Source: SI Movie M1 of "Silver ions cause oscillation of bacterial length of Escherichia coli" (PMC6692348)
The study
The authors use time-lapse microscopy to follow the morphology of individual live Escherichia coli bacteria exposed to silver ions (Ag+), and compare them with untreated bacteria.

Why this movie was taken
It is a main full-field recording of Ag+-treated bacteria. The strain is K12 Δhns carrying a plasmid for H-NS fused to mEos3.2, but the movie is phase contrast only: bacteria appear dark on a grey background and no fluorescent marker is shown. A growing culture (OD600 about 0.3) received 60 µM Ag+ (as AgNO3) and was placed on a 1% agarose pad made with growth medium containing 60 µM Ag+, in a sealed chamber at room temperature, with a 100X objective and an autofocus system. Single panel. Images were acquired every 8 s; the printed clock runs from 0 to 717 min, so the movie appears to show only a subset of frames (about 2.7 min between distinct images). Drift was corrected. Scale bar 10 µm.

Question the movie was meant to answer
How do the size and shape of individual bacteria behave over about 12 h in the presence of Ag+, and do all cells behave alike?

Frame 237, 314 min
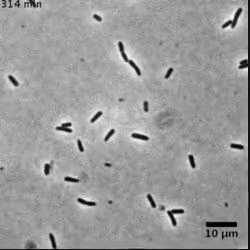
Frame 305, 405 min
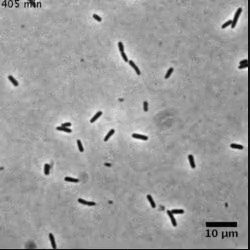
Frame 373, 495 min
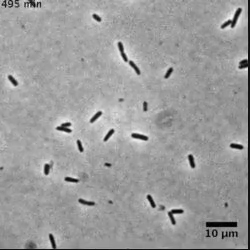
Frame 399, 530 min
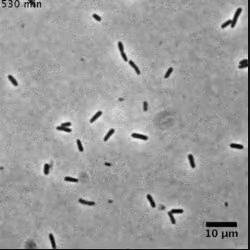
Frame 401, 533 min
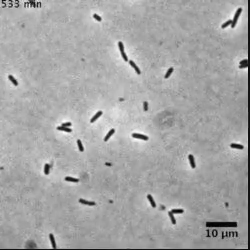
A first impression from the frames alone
Arrested cells contract abruptly one at a time, hours apart, by a similar first step. Seen: after hours at nearly constant length, five rods each lose about 6-11% of length within roughly 15 min or less, at onsets from about 228 to 668 min, while neighbours hold. Known: a step near 10% is about the stretch turgor gives an E. coli wall. Inference: each cell may cross a threshold at which the Ag+-damaged inner membrane suddenly loses its barrier and turgor collapses. Steady poisoning alone would predict gradual, more synchronous shrinkage. The spread in onset could reflect a random single-hit failure or cell-to-cell differences in Ag+ load.

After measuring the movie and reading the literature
Some silver-treated bacteria suddenly shorten, each in turn
Under silver ions, 5 of 19 measured E. coli in this movie suddenly lost about 4 to 11 percent of their length at separate times and had not regained it when the movie ended, but 4 other cells made equally sudden drops that reversed, and the source paper already reports step-wise shrinkage.

What matters most is a limit. Nothing in this movie reports the membrane, and the drops in question are not distinct in size from drops that reverse. Membrane failure with turgor collapse is therefore untested here.

The drops themselves are real. Of 19 rods measured, 5 shorten abruptly, at 226, 410, 575, 594 and 668 min, by 4-11% in the fitted step. A step fits better than a ramp in all five, even on thinned frames. During each event the other measured cells together change by less than 1%, so no field-wide focus jump made them. Both pole edges move in and width changes little. Counting every rod, 8 of 19 end at least 10% below their later peak; 5 of those 8 do so by a clear step, the others gradually or ambiguously.

Several measurements cut against a special threshold event. Four of the other 14 rods made eight drops of at least 6% that all recovered. The five were not still beforehand: after the first drop they stand at 0.94-0.99 of their starting length, so much of the step undoes earlier lengthening. And permanence is weak. None of the five regained half its loss, but three were watched for only 45-140 min afterwards, while the top-left rod took 123 and 331 min to recover from two drops. Only the upright and V members, watched 492 and 305 min and still shrinking, make a good case for a lasting loss.

A second silver movie shows one such drop among five isolated non-growing rods, and two slow ramps. Untreated cells showed no drop of 6% in nine usable tracks, but those last about 50 min in dividing cells and cannot show absence.

Turgor loss remains sensible. Hyperosmotic shock shortens E. coli by about 10% (PMC8418109), and LL-37 shrinks single cells as their membranes open (PMC5509375). The main rival is a downstroke of the ordinary reversible length changes that had not recovered by the end. Five onsets cannot tell a random hit from uneven silver load.

The paper already has the core: about 55% of its shrinking bacteria did so step-wise, and Fig. 2A arrows the step in what matches the first of these five rods. Fig. 1 plots the reversible jumps, Fig. 3 their spectra, Fig. 4C a model said to give steps. What is left is a list of timings, the overlap with reversible drops, and a reading that a permeability dye could test.

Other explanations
1. Downstroke of the paper's reversible length changes, not yet recovered when filming stopped (0.35). For: equal speed and size in recovering rods, slow recovery of 123-331 min in the top-left rod, and only 45-140 min watched in three of five. Against: 0 of 5 regained half; upright and V members kept shrinking for 5-8 h.
2. Optical: focus, tilt or lifting of a pole, compression (0.15). For: steps about 1 px in a compressed 250-px movie; a shared early dip, first component 49% in frames 1-180. Against: neighbours hold; both pole edges move in; the upright rod's curve is the same in the authors' 8 s data (Fig. 2A). Tilt of single cells cannot be excluded.
3. Division or loss of a segment (below 0.05): no daughter or fragment in frames viewed.
Random hit versus uneven Ag+ load or sensitivity is a sub-question under turgor loss: five onsets cannot separate them.

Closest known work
PMC6692348 (source, opened): nearest. Same cells; step-wise shrinkage counted and one event plotted. Left as new: timings for five events, their overlap in size with reversible drops, and the untested turgor reading.
PMC5509375 (opened, passages): LL-37; shrinkage coincides with outer-membrane loss at 2-50 min, more at inner-membrane permeabilization, presumed osmolyte loss. Differs: peptide, dyes, faster.
PMC13420454 (opened, passages): cecropin A, abrupt arrest and shrinkage with permeabilization.
PMC8880245 (opened, passages): table linking shrinkage to outer-membrane permeabilization for several compounds.
PMC8418109 (opened, passages): 9.6-10% length strain on hyperosmotic shock; no silver.
PMC3325977 (abstract only): volume in hyperosmotic shock.

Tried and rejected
Shared focus jump or splice: rejected, neighbours hold. Hinge in place of step: worse in 5 of 5, also on thinned frames. 'Irreversible', used in my first draft: withdrawn for 3 of 5 after timing recovery in other rods. 'Similar first step': loose, 4-11%. First automatic tracking merged V and chain members and was replaced. First M3 tracking unreliable; repeated by hand-picked rods, still too short. Single-hit onset law not fitted: five events. Silver plus single-cell shrinkage searches gave only the source as directly relevant.

